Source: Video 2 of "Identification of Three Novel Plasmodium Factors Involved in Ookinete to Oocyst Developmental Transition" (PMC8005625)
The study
The authors disrupt three genes in the rodent malaria parasite P. berghei and test each mutant at successive steps of its development in the mosquito. The ookinete, described in the paper as crescent shaped, is the stage that crosses the mosquito midgut wall.

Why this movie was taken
It is part of an ookinete motility assay comparing mutants with the parental line c507. Here the parasites are Δc01, in which part of the PIMMS01 coding sequence is replaced by a drug-resistance cassette. Ookinetes from a 24 h in vitro culture were mixed with Matrigel, left to set for 30 min at room temperature, and filmed by time-lapse. Single greyscale panel; no fluorescent marker is shown. Timing is unclear: the caption says 20 frames per s for 2 min, the methods say one frame every 5 s for 10 min; the file has 121 frames. No clock or scale bar.

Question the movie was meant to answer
Do Δc01 ookinetes move in Matrigel, and if so, in what manner and how fast?

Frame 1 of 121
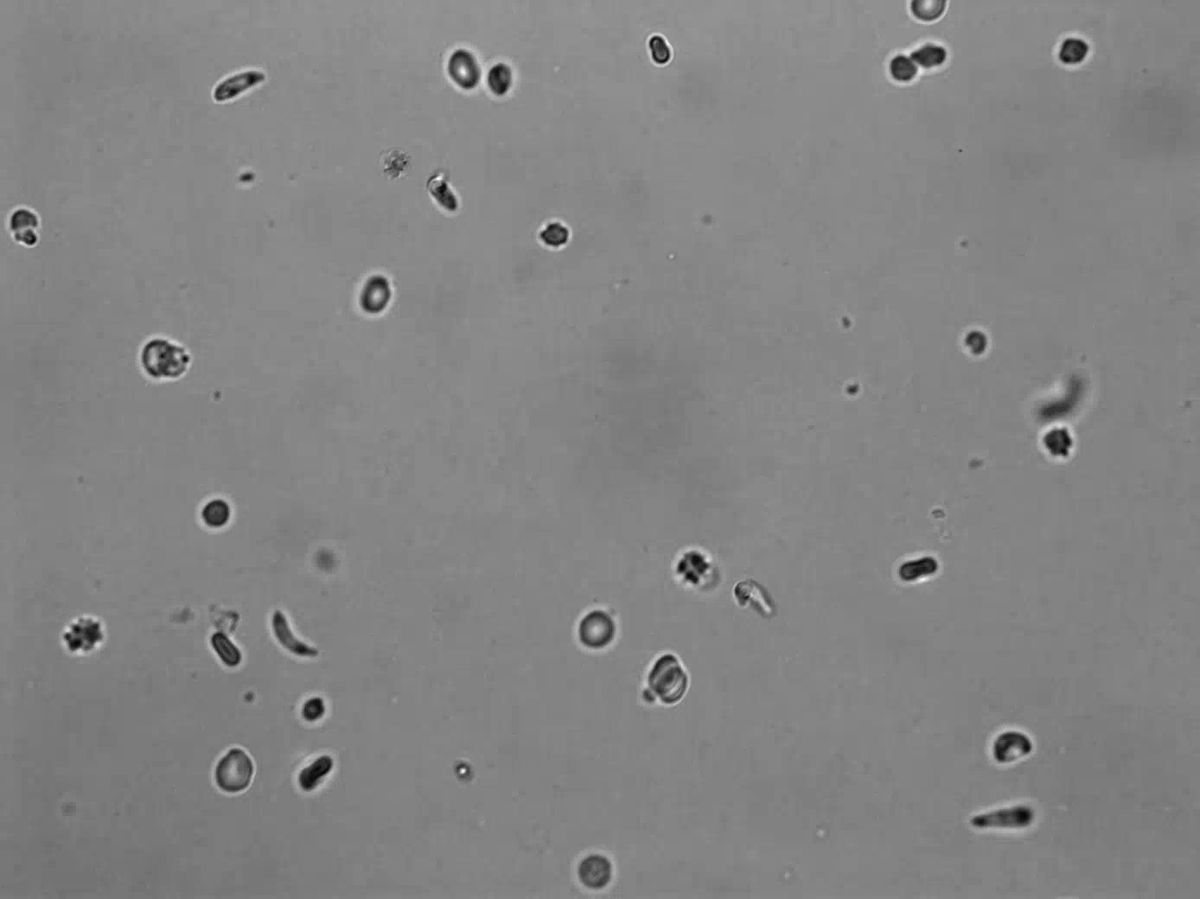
The system is the *Plasmodium berghei* ookinete, the motile zygote-derived stage that must glide through the mosquito's midgut wall before it can become an oocyst. Here Matrigel stands in for the tissue, giving the parasite a three-dimensional matrix to grip.

From other work, gliding needs no cilia and no crawling protrusions. Micronemes at the apical end secrete adhesins such as CTRP, and myosin A, anchored in the inner membrane complex beneath the plasma membrane, drives actin and the linked adhesins rearward, pushing the cell forward. The pellicle and its subpellicular microtubules hold the curved shape, and wild-type ookinetes typically corkscrew through gel (PMC4286792, PMC3402405).

These Δc01 parasites lack part of the PIMMS01 coding sequence, and the assay asks whether that motor system still works. At least some mutants have completed the shape change from round zygote: a slender crescent with tapered ends lies among the blood cells, and two slim, slightly curved cells lie far from it and near each other. A tapered cell, a bent one beside a crenated cell and a blurred, curved one at another depth in the gel are probably ookinetes too.

Most other cells are probably carried-over red cells, seen as discs, edge-on rods and spiky, crenated forms. Lacking a motor, they will reveal any drift of the gel. A single frame shows form, not motility.

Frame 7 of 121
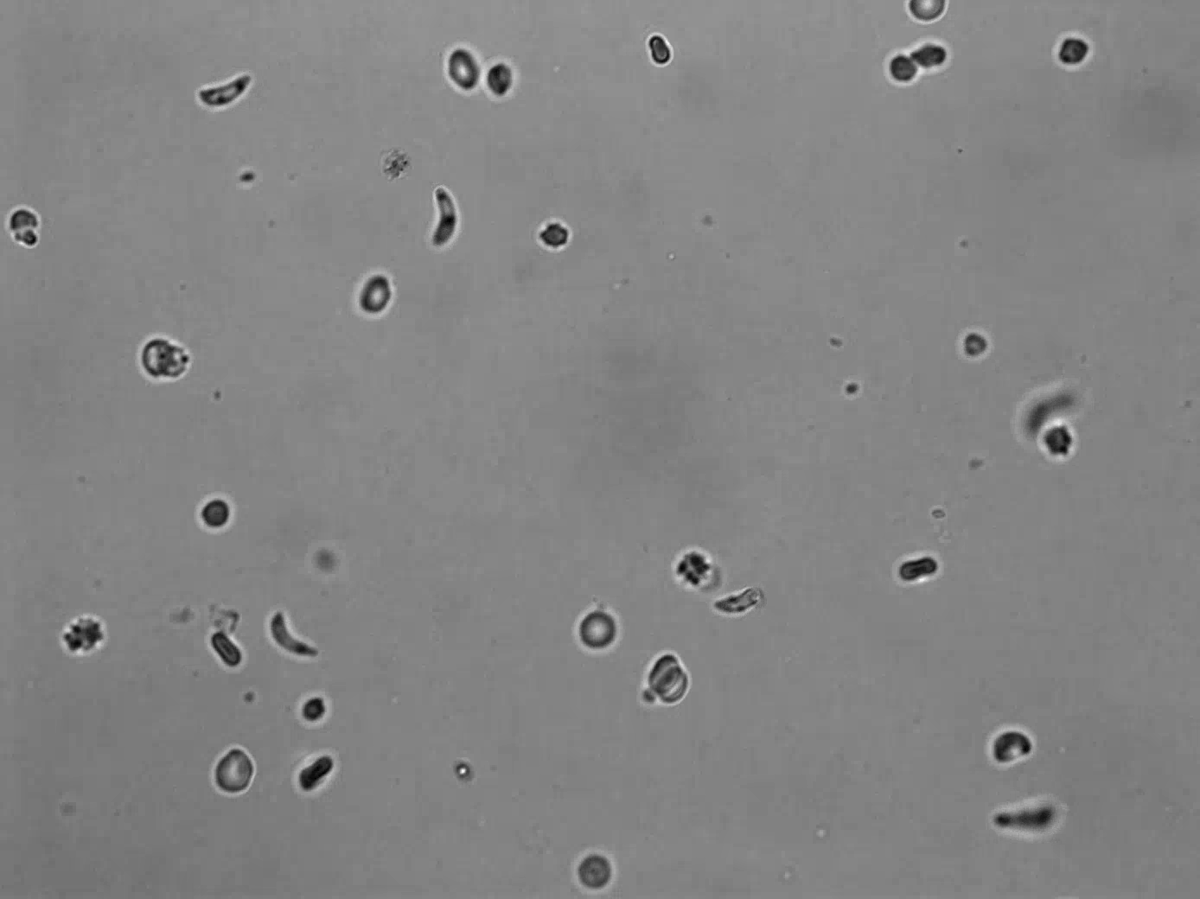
Δc01 ookinetes are gliding: five of the six change position while neighbouring red cells hold theirs, so the gel is not drifting. The partial PIMMS01 disruption therefore leaves a working gliding motor, presumably the actomyosin one, in these cells. Of the two slim parasites far from the slender crescent, the one that lengthens in view, called the elongated parasite from here on, advances by nearly half a body length. The tapered one gains about two-fifths on a heading roughly at right angles to it. The other slim one, called the short parasite, gains about a quarter in the direction opposite to the tapered one. Such unrelated headings are what self-propelled cells would show.

The elongated parasite goes from a foreshortened rod to a clear crescent as it advances, and the short one curves from nearly straight. Both changes fit tilting and rotation about the long axis and so corkscrew gliding. The ookinete beside the crenated cell folds sharply, then its rear follows its front around the bend. It may be flexing through a tight gap in the gel, though a helical turn seen in projection could look similar.

The slender crescent barely moves, so motility varies among cells. These displacements suit 5-s frames; at 20 frames per second they would be implausibly fast.

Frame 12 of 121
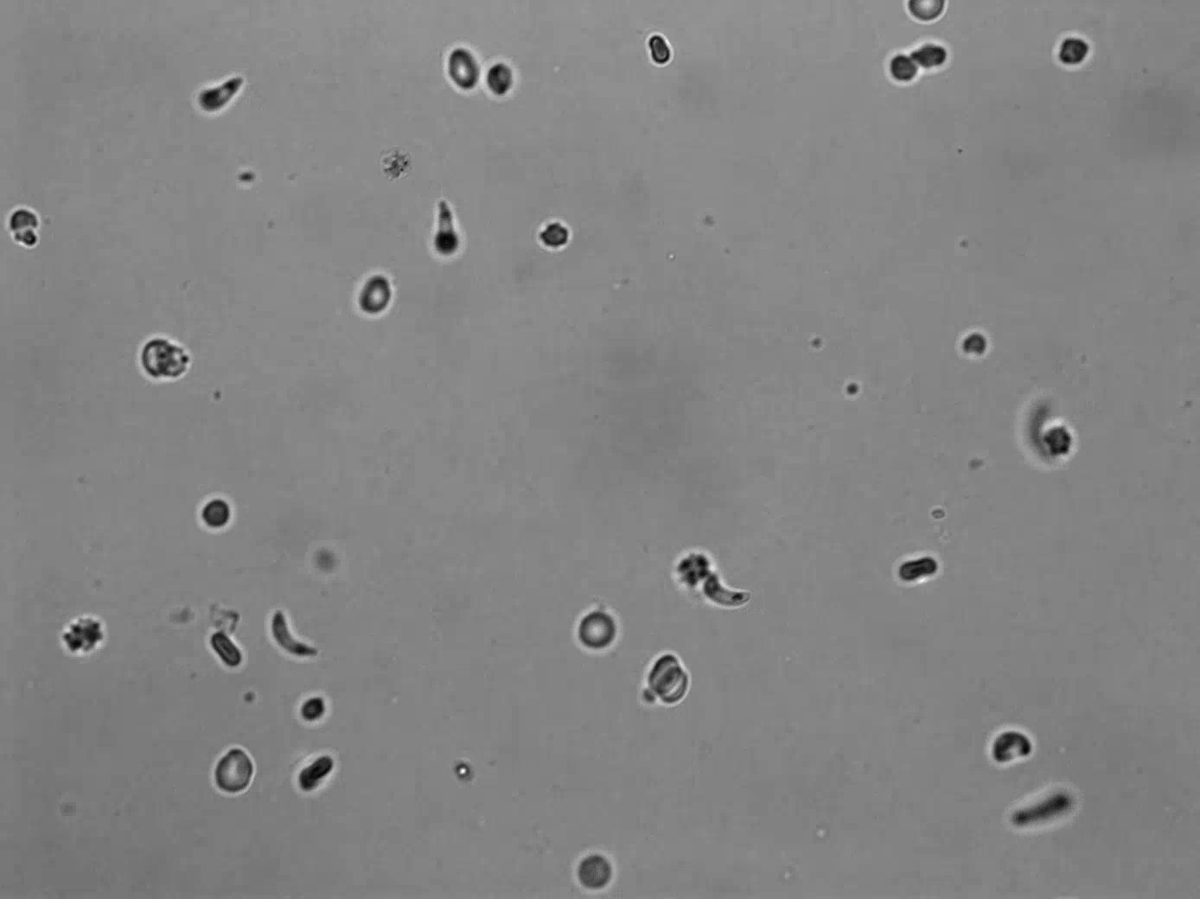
Δc01 ookinetes keep gliding while turning in three dimensions, which strengthens the case for a corkscrew path. The elongated parasite creeps forward, broad end leading, and changes from a curved body in side view to a foreshortened taper with a dark, rounded front. The short ookinete foreshortens similarly with little net advance. Both are probably tilting along the optical axis as their curved bodies rotate, so their flat displacement underestimates true travel.

The ookinete beside the crenated cell advances until its front reaches that cell and arcs into a crescent. The crenated cell itself hardly moves, but a faint grey body that clung to its flank disappears from that side just as the parasite's front arrives, so contact is likely. The blurred parasite is now clearly gliding, following its own curve past another crenated cell, probably at a different depth. The tapered one also advances, about a quarter to a third of a body length. If frames are 5 s apart and ookinetes are 10–12 µm long, that is roughly 6–9 µm/min, a speed plausible for a working motor. The slender crescent remains essentially stationary.

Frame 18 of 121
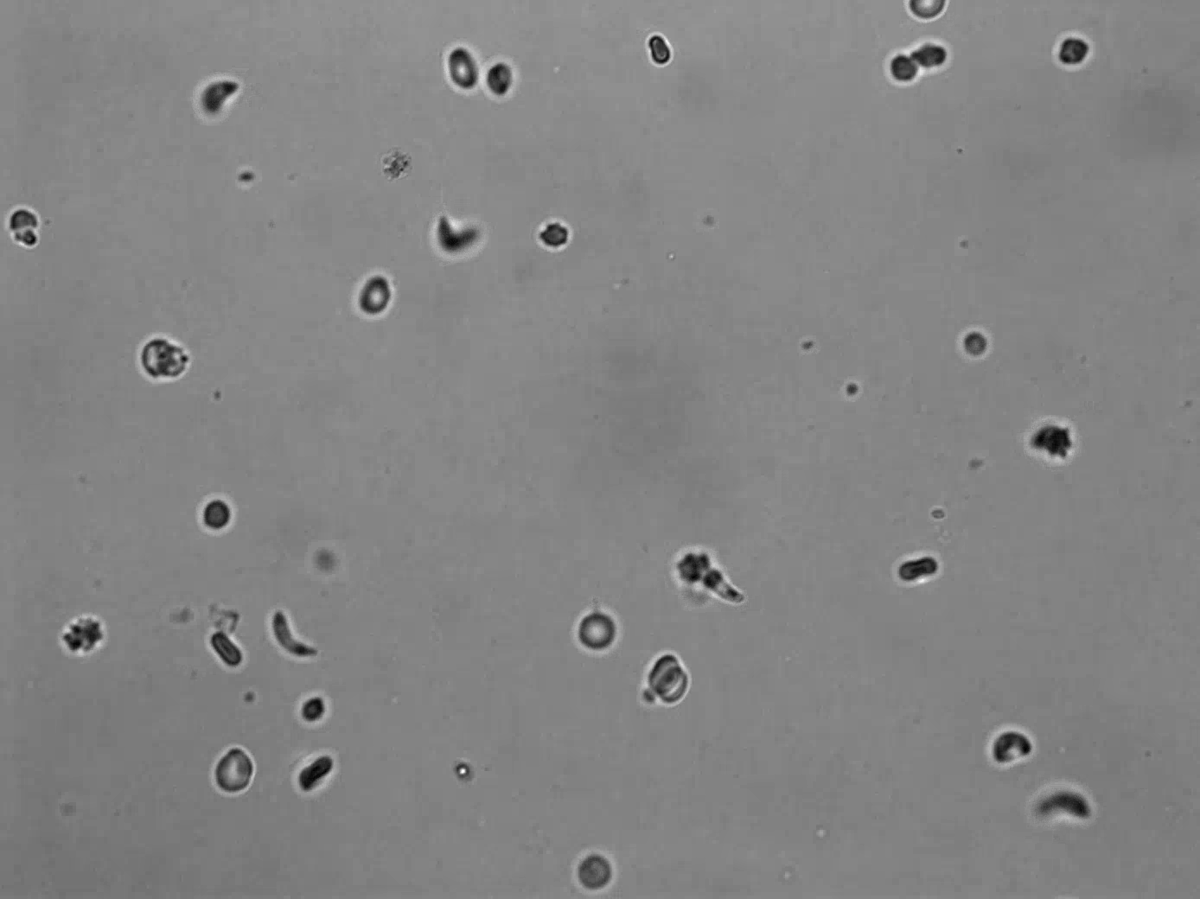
The Δc01 ookinetes keep gliding, and their curved bodies roll as they go, so the motor appears to deliver rotation as well as thrust. The elongated parasite shows this best: its dark, rounded front opens into a new arm swinging sideways while the narrow rear follows, turning the taper into a hooked crescent. This supports the earlier reading that it was tilted along the optical axis, though active bending could contribute.

The tapered ookinete advances about a third of a body length while changing from a near-straight rod to an arch, again at a pace near the earlier estimate. The short one also changes profile but gains little ground.

The blurred parasite slides into the crenated cell's silhouette until its trailing body disappears, without displacing that cell, so it is probably passing at another depth. The ookinete beside the other crenated cell straightens and its rear edges forward only slightly, while its front rounds up against that cell, tilting out of plane or slowed by the obstacle. A faint grey body now lies along a different side of the crenated cell. It is probably the one seen on its flank before, shifted by the parasite's arrival or turned with the cell, so the parasite seems to exert force on this pair.

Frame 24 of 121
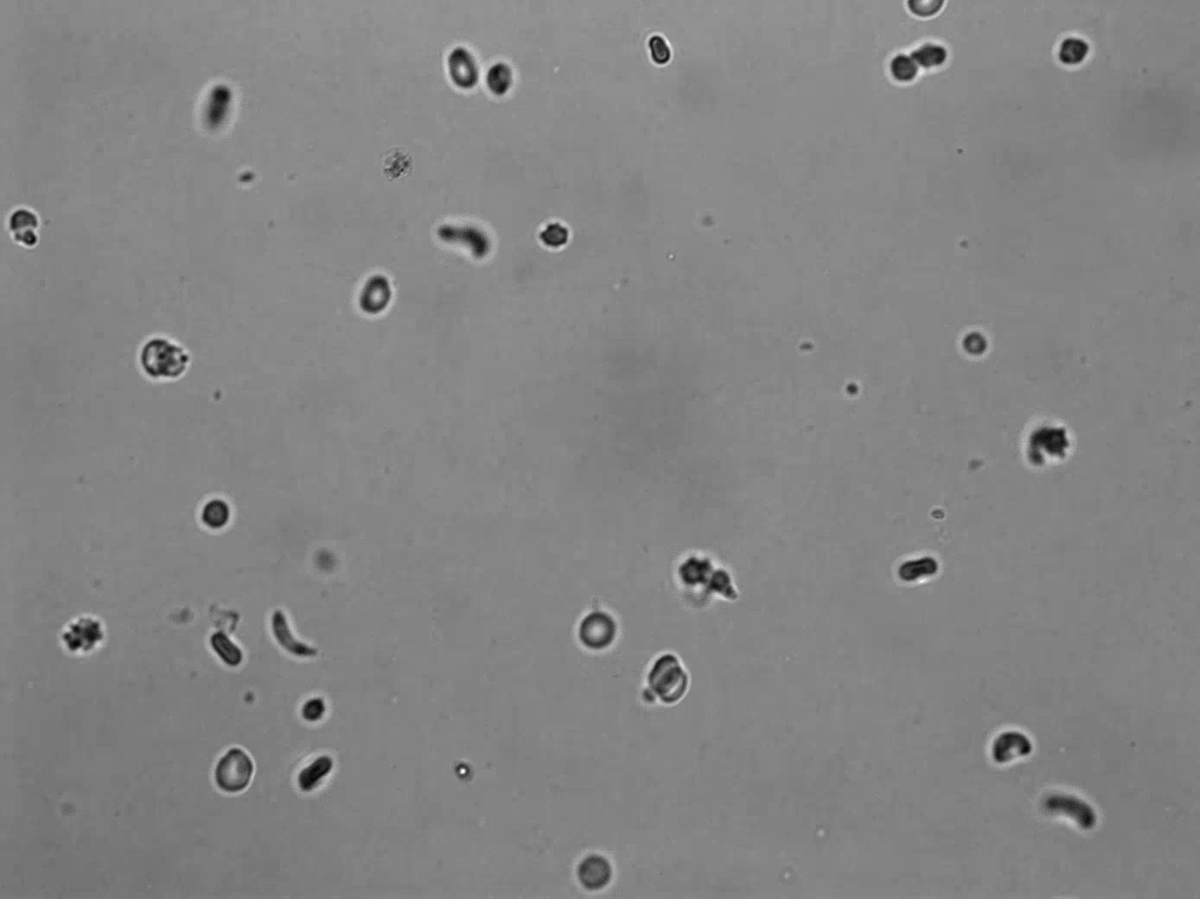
The elongated Δc01 parasite now gives the clearest sign of corkscrew gliding: its curved body goes from hooked one way, through almost straight, to arched the other way while edging forward. A rigid crescent rolling about half a turn would look like this in projection. At 5 s per frame that takes about 30 s, although bending at the front could contribute. Its small net advance suggests that much of its motion is going into turning or into depth.

The blurred ookinete probably re-emerges: a curved arm grows from the far side of the crenated cell, which stays put, supporting passage at another depth. The short parasite swings from a comma into a blurred rod and gains a little ground, while the tapered one advances more slowly than before and its arch flattens.

The ookinete beside the other crenated cell shortens as its rear draws up behind a bulky front, favouring tilt out of plane over a complete block. The slender crescent stays still.

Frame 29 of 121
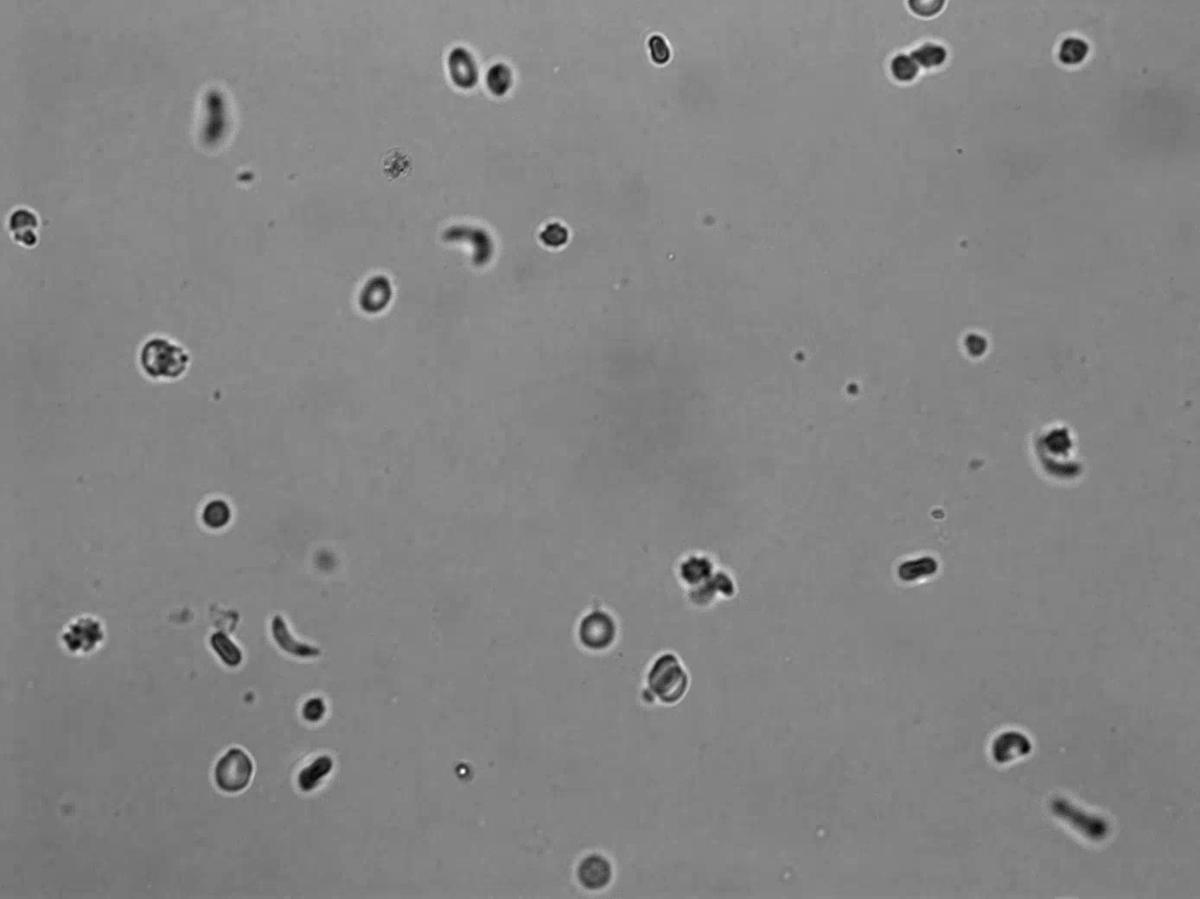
The Δc01 ookinetes keep converting thrust into curved, turning paths. The blurred parasite shows it most clearly: its arm lengthens and sweeps around the crenated cell into a wide arc, clearing most of that cell's outline. The cell stays in place with its spiky outline restored, so the parasite was probably overlapping it at another depth.

The tapered ookinete straightens from an arch into a rod while advancing about a fifth of a body length, roughly 5–6 µm/min on the earlier assumptions. Rolling of a rigid crescent would explain this. The elongated parasite's arch closes into a hook as its broad front swings round and its narrow rear inches after it. The short one lengthens in projection and moves forward, as if levelling out from a tilt.

Beside the other crenated cell, the ookinete gains a second, darker lobe that grows across the faint grey body lying there, giving it a folded outline. Its hidden front is probably coming back toward focus, which weakens the idea of a complete block; the grey body is a separate object, perhaps a red-cell ghost. The slender crescent remains essentially stationary, so motility still differs among cells.

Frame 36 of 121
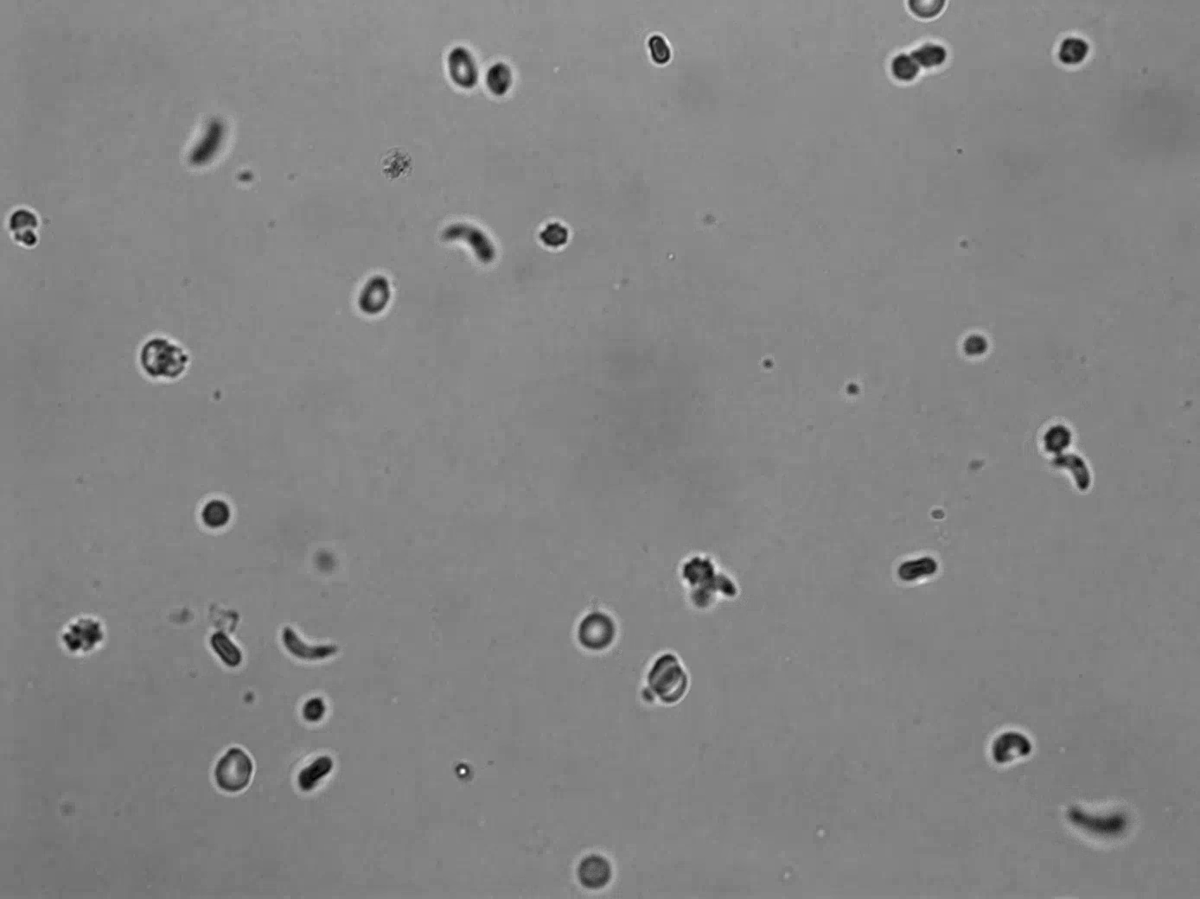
The slender crescent, until now still, is abruptly displaced. It shifts by about two-fifths of a body length toward its thinner end and swings nearly 40° within about 20 s, stops, and has begun to slide back by the end of the interval, while the red cells next to it hold still. Most of the outward shift comes in two 5-s steps, a brief peak near 24 µm/min that is faster than its gliding neighbours usually move. A sudden pull and release through the gel would fit as well as a burst from its own motor, so this does not show that it glides.

The blurred parasite leaves the crenated cell: its leading end condenses into a dark, round profile, then opens into a sharp crescent pointing away from the old path. This fits tilting along the optical axis and rolling up or down into focus, as expected of a corkscrew path. Within one frame, as the parasite pulls away, the crenated cell changes from a spiky star to a smoother ring almost in place. It has probably been turned, so the two were mechanically coupled and not merely overlapping. The tapered ookinete goes from rod to arch and blurs as it advances, so it is probably changing depth.

The short parasite advances about half a body length, roughly 8 µm/min on the earlier assumptions. The elongated one gains little as its hook opens, while the folded ookinete changes only slightly.

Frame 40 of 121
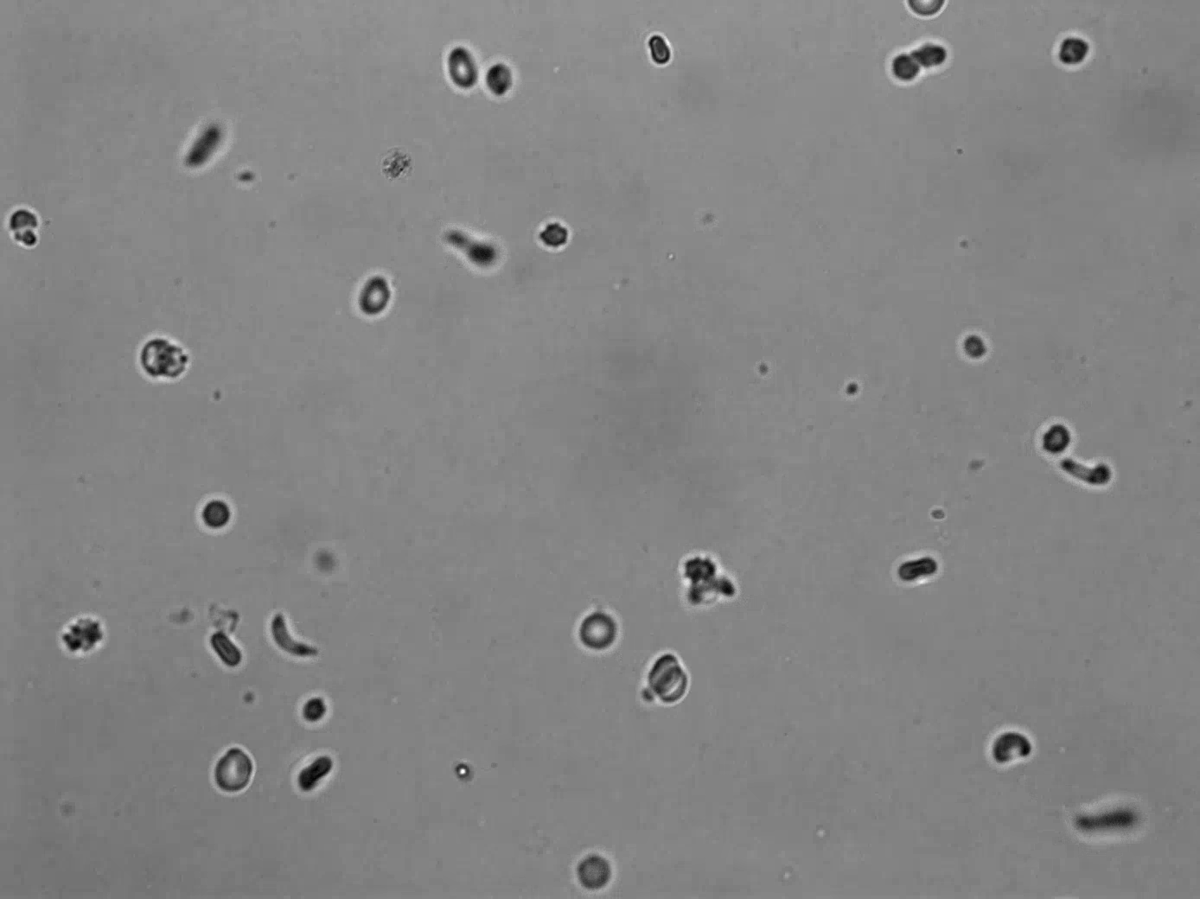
The Δc01 motor still drives rotation along with thrust. The once-blurred parasite, now in focus, glides away from the crenated cell by about a quarter of a body length and goes from crescent to straight rod to a crescent curved the other way. A rigid curved cell rolling about half a turn would do this, here in roughly 20 s at 5 s per frame, although bending at the dark, rounded front could contribute.

The elongated parasite returns from an arch to the taper with a rounded front seen around frame 12. Its curved body has probably cycled back to a similar tilt, with little net advance. The tapered ookinete straightens again but creeps forward only slightly, still out of focus.

The slender crescent finishes sliding back, thicker end leading, and comes to rest in almost exactly its old place and close to its old heading. The main backward step is as quick as the outward one. A precise return like this points to elastic recoil of a tethered or passively pulled cell more than to independent gliding, though a motor that pulled and then let go would look similar. The short and folded parasites change little.

